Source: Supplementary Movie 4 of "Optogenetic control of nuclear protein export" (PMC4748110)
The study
The authors build protein tags from a plant blue-light-sensing domain (AsLOV2) and test whether light can control where tagged proteins sit in living mammalian cells, with respect to nucleus and cytoplasm.

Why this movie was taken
To test two such tags together in the same cell. Human HEK 293T cells co-express mCherry fused to a constitutive nuclear import signal and the tag LEXY, and EGFP fused to a constitutive nuclear export signal and the tag LINuS. Each colour shows where that fusion protein is. Panels: left, mCherry-LEXY (grey); middle, GFP-LINuS (grey); right, merge (mCherry red, GFP green). Cells receive 1 s of blue light every 30 s for 15 min; this light also excites EGFP. Epifluorescence, 63x objective; both channels imaged every 30 s. Clock in minutes:seconds, 00:00 to 15:30. No scale bar is shown. The exact clock time of the first pulse is not stated, and a few frames of the file are repeats.

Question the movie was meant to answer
Where is each of the two proteins in the cell over the course of the pulsed blue light, and does either distribution change, and when?

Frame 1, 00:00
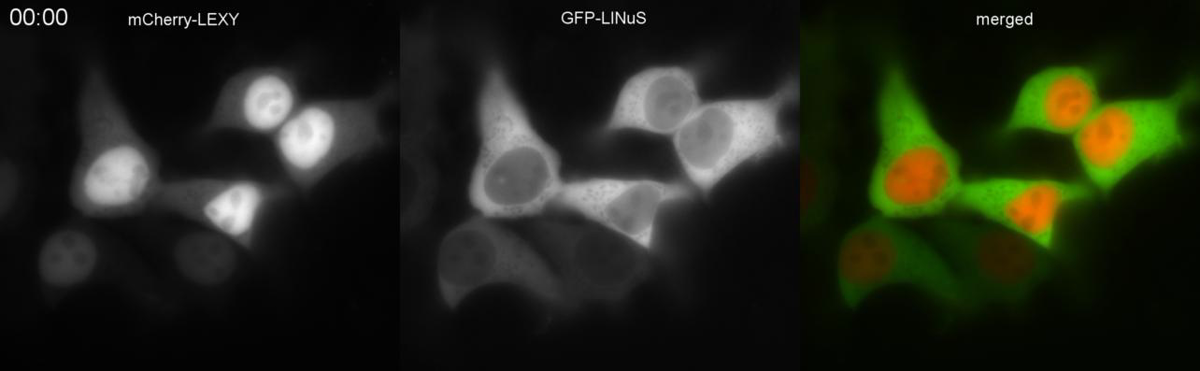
These HEK 293T cells hold two proteins that shuttle through nuclear pores under opposing signals. Each tag is built on AsLOV2, whose C-terminal Jα helix docks against the core in the dark and unfolds when blue light triggers a flavin-cysteine bond. From the known designs, LEXY hides an export signal in that helix, so light should expose it to the exportin CRM1 [PMC8387026], while LINuS hides an import signal that light should offer to importins [PMC4104460]. The constitutive signals set the dark positions: import holds mCherry-LEXY in the nucleus, and export keeps GFP-LINuS out. The pulses test whether one light input can drive the two proteins in opposite directions in the same cell, with the helix refolding between pulses.

The cells now sit in the expected dark-like state. mCherry-LEXY is roughly 2.5 times brighter in the nucleoplasm than beside it, with the probable nucleoli standing out as darker patches. GFP-LINuS fills the cytoplasm and is depleted from the nuclei, most in the leftmost cell (about two thirds of the cytoplasmic level) and less in the others; the residual nuclear signal may be partly out-of-focus cytoplasm. Two dimmer cells, probably expressing less, show the same arrangement. One small spot inside the leftmost nucleus carries more LINuS than the nucleoplasm around it, perhaps a pocket of cytoplasm. Imaging EGFP itself delivers blue light, but a single brief exposure would leave little time for transport to shift these pools.

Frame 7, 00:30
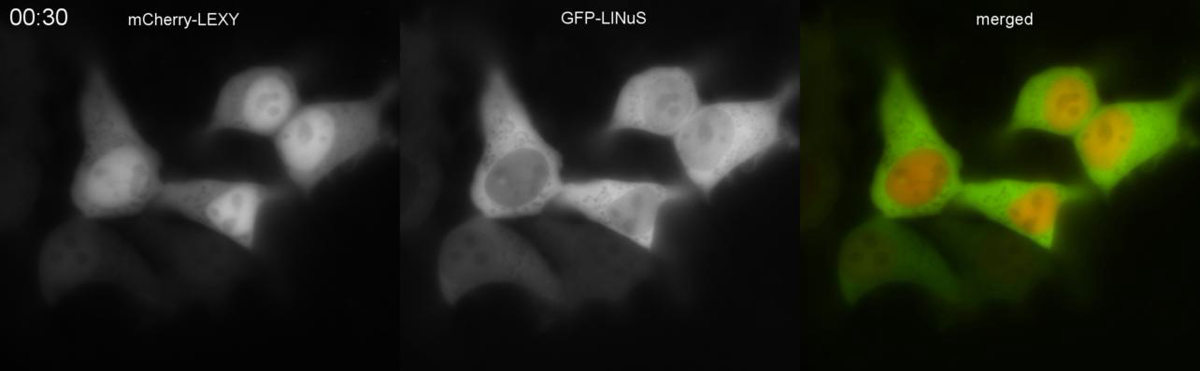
Within the first 30 s, CRM1 is probably already carrying mCherry-LEXY out of the nuclei. Nuclear signal falls by about a fifth in the bright cells while the cytoplasm brightens in the same cells, so the protein is being redistributed; bleaching alone would dim both. The Jα helix must therefore have released its export signal quickly enough for export to outpace the constitutive import. Nuclei still hold roughly 1.7 times the cytoplasmic level in the bright cells, but the two dim cells have lost most of the nucleus-cytoplasm contrast. The nuclear outlines and nucleolar gaps persist, which argues for transport through intact envelopes.

GFP-LINuS starts moving the opposite way in every cell, consistent with importins binding the uncovered import signal. Its nuclear-to-cytoplasmic ratio rises by roughly 10 to 30%. In the touching pair and the dim cells the nuclei now nearly match the cytoplasm, while the leftmost cell still clearly excludes LINuS. That cell began with the deepest exclusion and its ratio has risen about as much as its neighbours', so it differs in starting level rather than in response. The LINuS change looks less dramatic than LEXY's mainly because the dark contrast it has to reverse was smaller.

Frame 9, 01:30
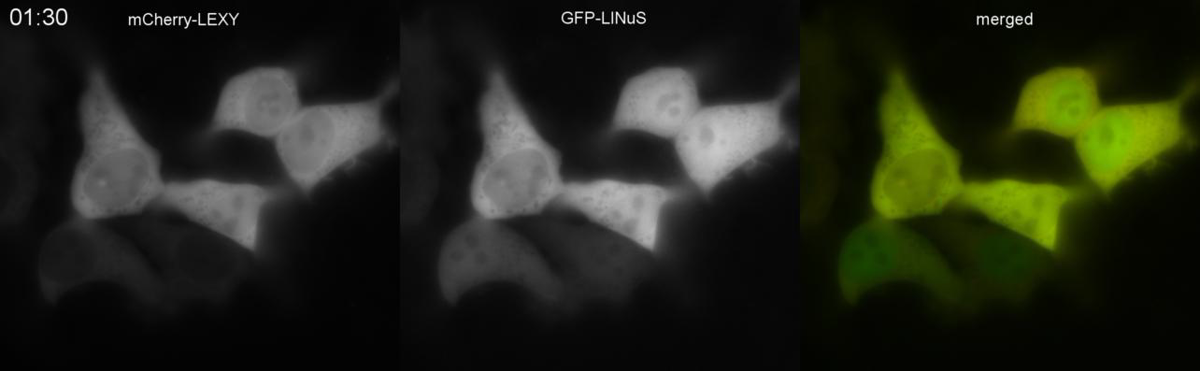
CRM1-driven export has now overtaken import for mCherry-LEXY. At 01:00 the bright nuclei still hold 15 to 30% more than their cytoplasm, while the dim cells have already tipped just below equality. By 01:30 the four bright cells are at equality, the leftmost cell and the touching pair edging below it, and the dim nuclei are clearly darker than their cytoplasm. Passive mixing would stop at equality, so the dim cells' crossing points to net active export. In vitro, wild-type AsLOV2 relaxes with a time constant of roughly 55 s [PMC3867380], so 30 s pulses probably keep many helices undocked.

GFP-LINuS keeps entering. The touching pair and one dim cell are now nuclear-enriched by about 15 to 30%, and the middle cell and the other dim cell are about even. The leftmost nucleus remains slightly below its cytoplasm, but its ratio has risen about 1.4-fold since the start, as in the pair. Its import is therefore responding normally from a lower starting level, and LEXY leaves it as fast as it leaves its neighbours.

The spot inside the leftmost nucleus now shows LEXY brighter than the emptying nucleoplasm, where at first it showed LINuS. It follows the cytoplasm in both proteins, which fits a cytoplasm-filled infolding of the envelope.

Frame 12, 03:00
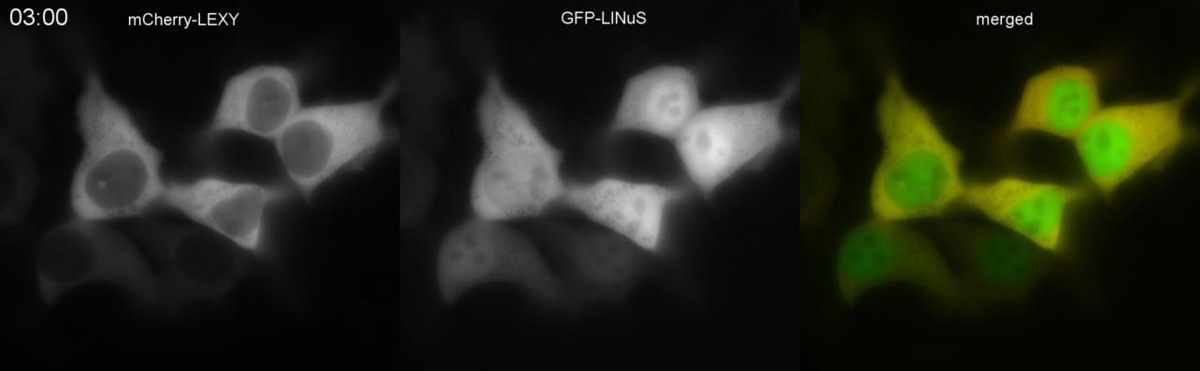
CRM1 keeps draining mCherry-LEXY until every visible nucleus is clearly depleted, to roughly half to two thirds of the adjacent cytoplasm. The middle cell, the last to cross over, has a nucleus darker than its cytoplasm by 02:00. Contrast rises more gently from 02:30 to 03:00, so export is probably nearing balance with the constitutive import. The nucleolar gaps fade in this channel as the surrounding nucleoplasm empties; some of the remaining nuclear haze is probably out-of-focus cytoplasm.

Importins have meanwhile strengthened the nuclear enrichment of GFP-LINuS in the touching pair, with nucleoli as gaps in the filled nucleoplasm. The two dim nuclei also outshine their cytoplasm, and the middle cell's is slightly ahead. The leftmost nucleus draws level with its cytoplasm by 02:30 to 03:00. Its ratio has risen about 1.5-fold, within the range of its neighbours, so it reaches equality later because it started with the strongest exclusion. The permanent export signal probably keeps a large cytoplasmic pool, making LINuS's shift smaller than LEXY's. All nuclei are now relatively LINuS-rich: one light input has moved the two proteins in opposite directions.

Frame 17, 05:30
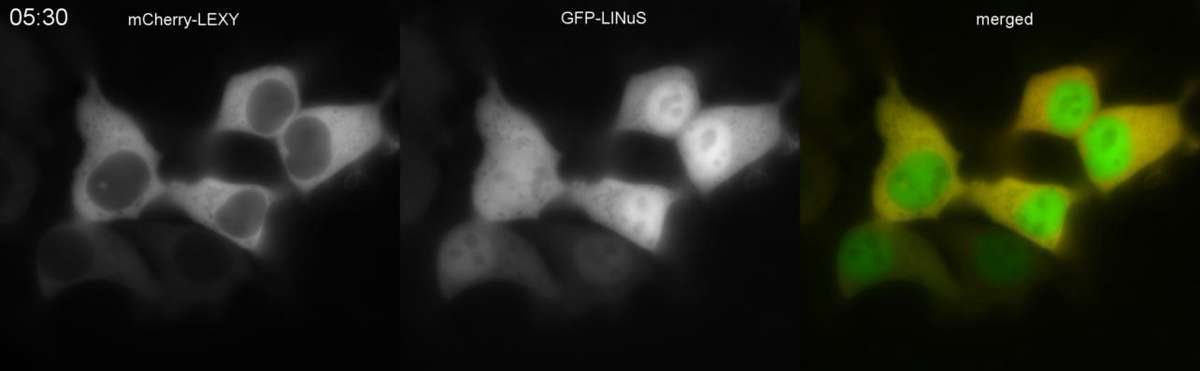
LEXY export is settling toward a balance while importins are still accumulating LINuS in the nuclei. Nuclear mCherry-LEXY falls only slightly further, to about half the adjacent cytoplasmic level in all cells. A plateau need not mean transport has stopped: CRM1 probably still exports LEXY as the constitutive signal returns some of it, with each pulse renewing the undocked helices.

GFP-LINuS changes more. The middle cell, slightly enriched at 03:00, now has a nucleus about 1.3 times its cytoplasm, and the touching pair reaches about 1.3 to 1.45. The leftmost nucleus has moved past equality to about 1.1 to 1.2 times its cytoplasm; its outline is faint because that contrast is small. Its cytoplasm dims as its nucleus fills, so this is redistribution. Both tags receive the same pulses, so LINuS's longer approach probably reflects its import signal working against permanent export, although differences in helix recovery could contribute. The persistent cytoplasmic pool fits that tug-of-war.

At 05:00 a notch becomes visible in the nucleus of the pair's right-hand cell just as the spots inside two other nuclei fade, so a change of focal plane may have revealed an existing indentation. The middle cell begins to thin the tapering arm that reaches its leftmost neighbour.

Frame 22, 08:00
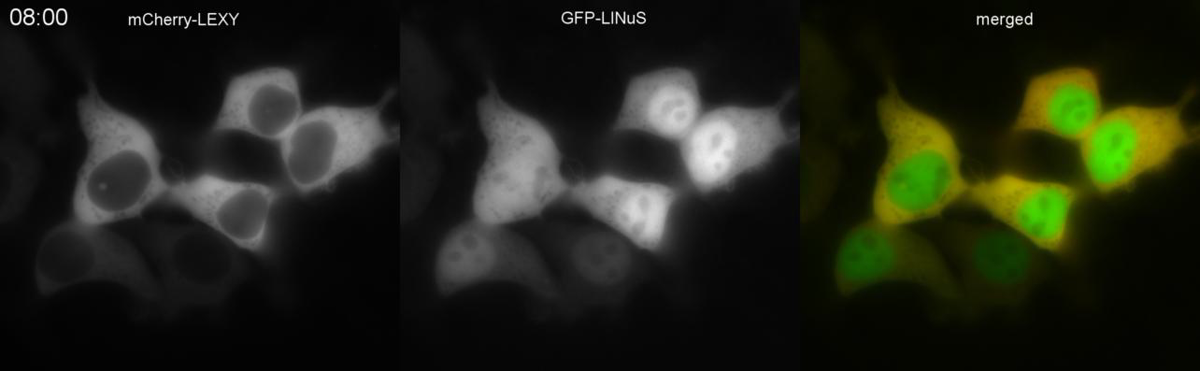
Both proteins are now close to a light-driven steady state, in which import and export nearly cancel for each. mCherry-LEXY stays depleted from every nucleus, at about half the cytoplasmic level or slightly less, with no rebound from 05:30 to 08:00. Repeated pulses therefore hold the export-dominated state: any LEXY re-imported as helices refold between pulses must be matched by renewed CRM1 export. The bright LEXY spot persists inside the emptied leftmost nucleus, as expected if it is cytoplasm in an infolding of the envelope.

GFP-LINuS remains enriched in the touching pair, the middle cell and the dim cells, with a small further gain, clearest in the right-hand cell of the pair. The leftmost nucleus is also modestly enriched, at about 1.2 times its cytoplasm. That is lower than its neighbours, but it is about 1.85 times its own starting ratio, as large a change as theirs. Its lower level was therefore present before the light response and is not a failure of light-driven import.

In the right-hand cell of the pair, the nucleus tilts by roughly 15° and its notch becomes shallower, while different nucleolar gaps come into view. It probably rotated or deformed, though drifting focus may contribute to the nucleolar changes; its sharp boundary in both channels argues against rupture.

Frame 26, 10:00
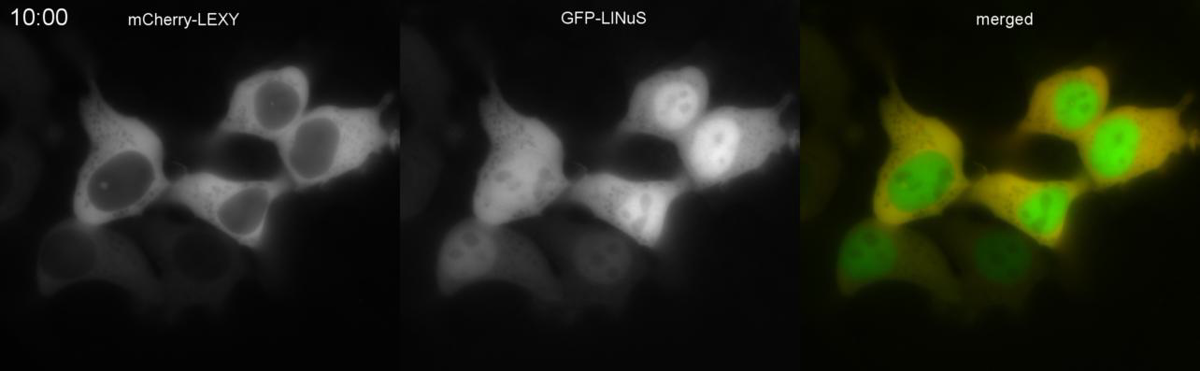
Both proteins stay at their light-driven steady state: mCherry-LEXY remains depleted from every nucleus, and GFP-LINuS remains enriched in the touching pair, the middle cell and the dim cells, with no clear further shift in any of them. This strengthens the earlier reading of a balance. The pulses probably keep enough helices undocked for CRM1 to offset LEXY's constitutive import, while LINuS import is held in check by its permanent export signal. The leftmost nucleus also holds its modest LINuS enrichment, about 1.2 times its cytoplasm.

The cells themselves keep moving. The left cell of the pair rounds out on its side facing away from the gap, and its nucleus shifts as its nucleolar pattern changes, probably through rotation or a small change in focal plane. From 08:30 this emptied nucleus also shows a tiny bright LEXY spot beside the nucleolar region, perhaps a second cytoplasm-filled infolding; type II nuclear invaginations have a cytoplasmic core and often lie near nucleoli [PMC9243388]. The middle cell's nucleus becomes more wedge-shaped. Both nuclei keep sharp LEXY boundaries, so the envelopes evidently still separate the two pools during these deformations.

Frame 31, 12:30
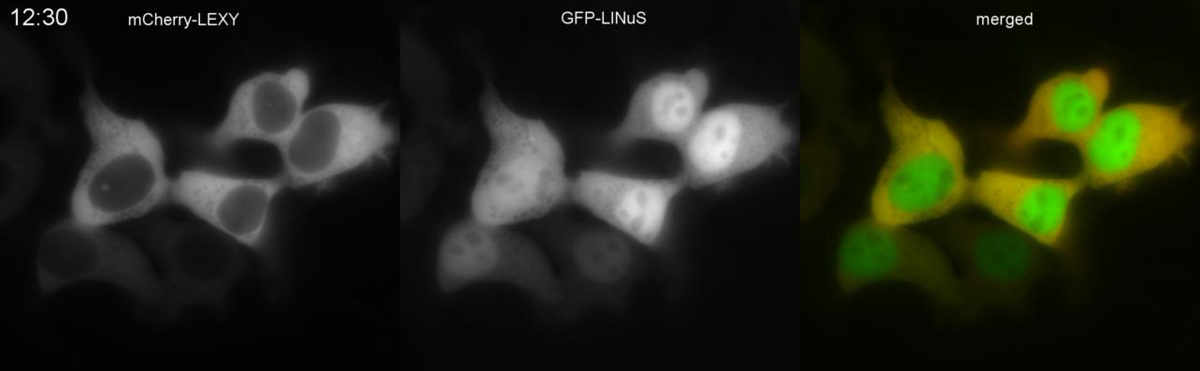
Transport stays balanced: CRM1 probably continues to offset LEXY's import, and LINuS's light-exposed import signal still holds its own against permanent export. mCherry-LEXY remains low in every nucleus. GFP-LINuS remains enriched in all six nuclei, least in the leftmost cell, where the nucleus now stands out from most of the surrounding cytoplasm at about 1.25 times its level.

The visible change is in cell shape. The left cell of the pair narrows the broad lobe on its outer side into a rounded knob by about 11:00 to 11:30, and keeps it to 12:30. Both proteins fill the knob, so it is cytoplasm, perhaps a bleb pushed out by cortical actomyosin contraction or a remnant of a retracting edge. The middle cell has meanwhile drawn in the tapering arm toward its leftmost neighbour, leaving a broad, blunt end, so more than one cell is pulling in its edges. The cause, including any light stress, cannot be judged here. The middle cell's nucleus rounds up from its earlier wedge, so that deformation was at least partly reversible. Both nuclei keep sharp boundaries and unchanged protein contrast, so reshaping has not noticeably disturbed transport.

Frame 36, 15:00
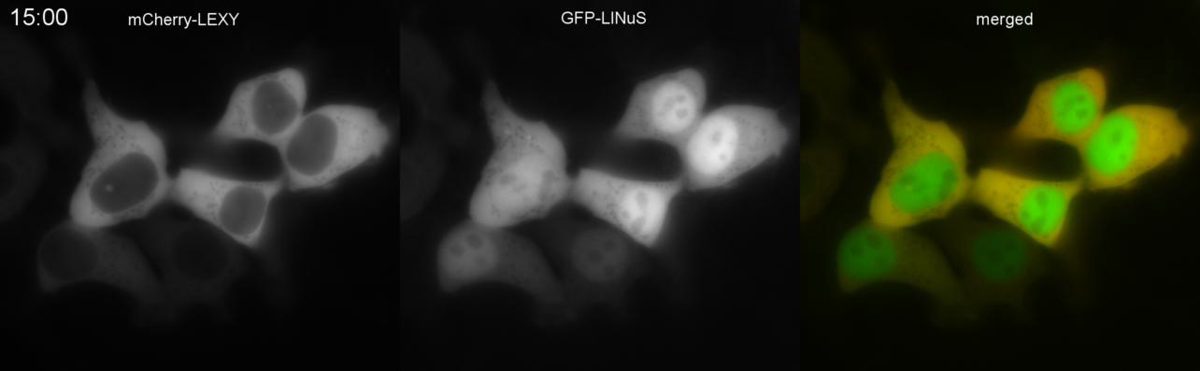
Both tags hold their light-driven balance to the end of the 15 min of pulses. CRM1 still keeps mCherry-LEXY low in every nucleus, and GFP-LINuS stays enriched in the pair, the middle cell, the dim cells and, more weakly, the leftmost cell. LEXY has now stayed on its plateau several times longer than its initial export took, so the pulses evidently sustain the state. The movie includes no long dark period, so it cannot show whether either protein returns.

The left cell of the pair reabsorbs its knob: the notch at the base fills between 13:00 and 14:00, leaving a smooth, broad lobe by 15:00. Cytoplasm carrying both proteins stays continuous throughout, so nothing pinched off. This fits a bleb or protrusion drawn back by the actomyosin cortex, and argues against lasting damage. Its neighbour's outer edge also smooths slightly as its fine spikes shorten, probably ordinary actin turnover. Neither change alters the nuclear contrast.

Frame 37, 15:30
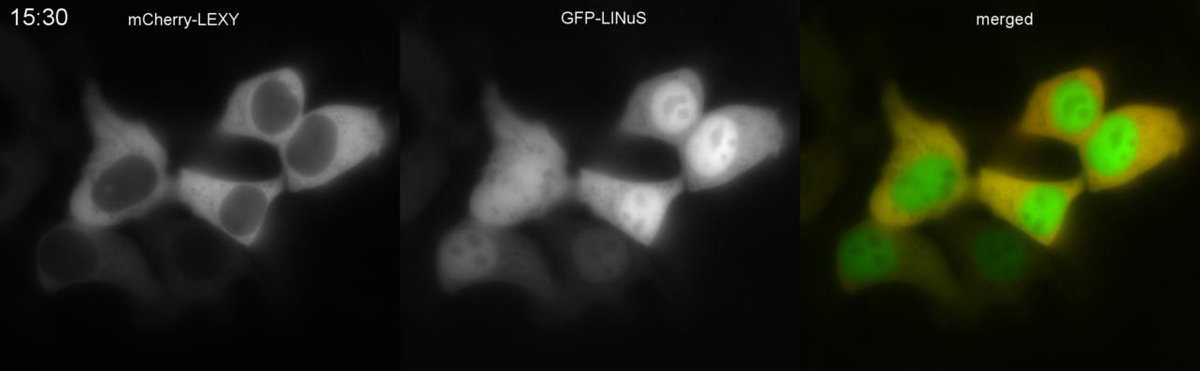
Both tags finish the movie at the balance they had already reached. CRM1 still keeps mCherry-LEXY low in every nucleus, while imported GFP-LINuS stays enriched in the pair, the middle cell and the dim cells, and more weakly in the leftmost cell. Neither protein shows a return toward its starting side. Only 30 s separates these frames, and the time of the last pulse is not given, so this says nothing about dark recovery.

The nucleoli look different in several nuclei at once: the curved gap in the left cell of the pair becomes more continuous, more gaps open in its neighbour, and those in the middle cell soften. The spot in the leftmost nucleus loses about half its contrast and the one in the left cell of the pair disappears. Such simultaneous changes, with nuclear outlines nearly fixed, suggest a small focal shift rather than nucleolar remodelling or closing of infoldings.

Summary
Both tags hide a transport signal in the light-sensitive helix of AsLOV2. In the known designs, blue light exposes an export signal on LEXY [PMC8387026] and an import signal on LINuS [PMC4104460], each opposing a constitutive signal. At 00:00, import held mCherry-LEXY in the nuclei, about 2.5 times the cytoplasmic level, and export kept GFP-LINuS cytoplasmic. By 00:30 LEXY was leaving and LINuS entering in every cell. LEXY was about even across the envelope in the bright cells at 01:30, already reversed in the dim cells, and clearly lower in all nuclei by 03:00. Crossing equality points to active export, presumably through CRM1, rather than passive mixing. LINuS began about as promptly but shifted less and took longer to settle: the touching pair was nuclear-enriched by 01:30, the middle cell slightly by 03:00 and clearly by 05:30, and the leftmost cell modestly by 05:30. From about 08:00 to 15:30 both distributions held, probably as a balance of ongoing import and export renewed by each pulse. Cells and nuclei changed shape meanwhile, but the nuclear boundaries of LEXY stayed sharp and the transport balance held.

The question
Both distributions change, in opposite directions within the same cells. mCherry-LEXY goes from nuclear to cytoplasmic, starting by 00:30, complete in direction by 03:00 and near plateau by 05:30 at about half the cytoplasmic level. GFP-LINuS goes from cytoplasmic to nuclear-enriched in all six cells by 05:30, ending roughly 1.25 to 1.5 times the cytoplasmic level and keeping a substantial cytoplasmic pool. Its nuclear-to-cytoplasmic ratio rises about 1.7- to 2-fold, against a fall of about 5-fold for LEXY; haze from out-of-focus cytoplasm makes all these ratios approximate. The frames at 00:00, 01:30 and 08:00 show the switch, and 12:30 and 15:30 show that it persists. The movie answers where and when clearly, to within 30 s. It answers causation only partly: there is no unlit control or dark recovery, and the first pulse is not timed. The study's Supplementary Movie 1 helps for LEXY alone: it stays nuclear for 3 min of mCherry imaging, leaves when light starts and returns over minutes afterwards.

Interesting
1. The leftmost nucleus ends with the least LINuS enrichment, but it also began with the strongest exclusion, and its ratio rose about as much as in its neighbours (1.9-fold). The difference therefore precedes the response to light; stronger LINuS export, weaker basal import or cell geometry could cause it. I am fairly confident of the equal response, not of the cause. Measure confocal ratios before and after light in many cells, and repeat with CRM1 inhibited.

2. The two dim cells lost half of their nuclear LEXY change in about 0.5 to 0.6 min, the bright cells in about 0.9 to 1.0 min. Supplementary Movie 1 shows the same order: roughly 0.4 min in its dim cells, 0.75 min in intermediate ones and 1.2 min in the brightest. High expression might saturate CRM1, slowing export. Confidence in the trend is moderate, in the cause low. Track export rate against mCherry level, with and without extra CRM1.

3. A small spot in the leftmost nucleus is bright in LINuS at 00:00 and in LEXY from 01:00, so it follows the cytoplasm whichever protein fills it. This favours a cytoplasm-filled infolding of the envelope, a known feature of cultured cells [PMC9243388], over trapped LEXY. A similar tiny LEXY spot comes and goes in the left cell of the pair, probably with focus. Confidence in the spot is high, in its identity moderate. Confocal stacks with a lamin marker would show an infolding, and photobleaching would reveal whether the protein exchanges.

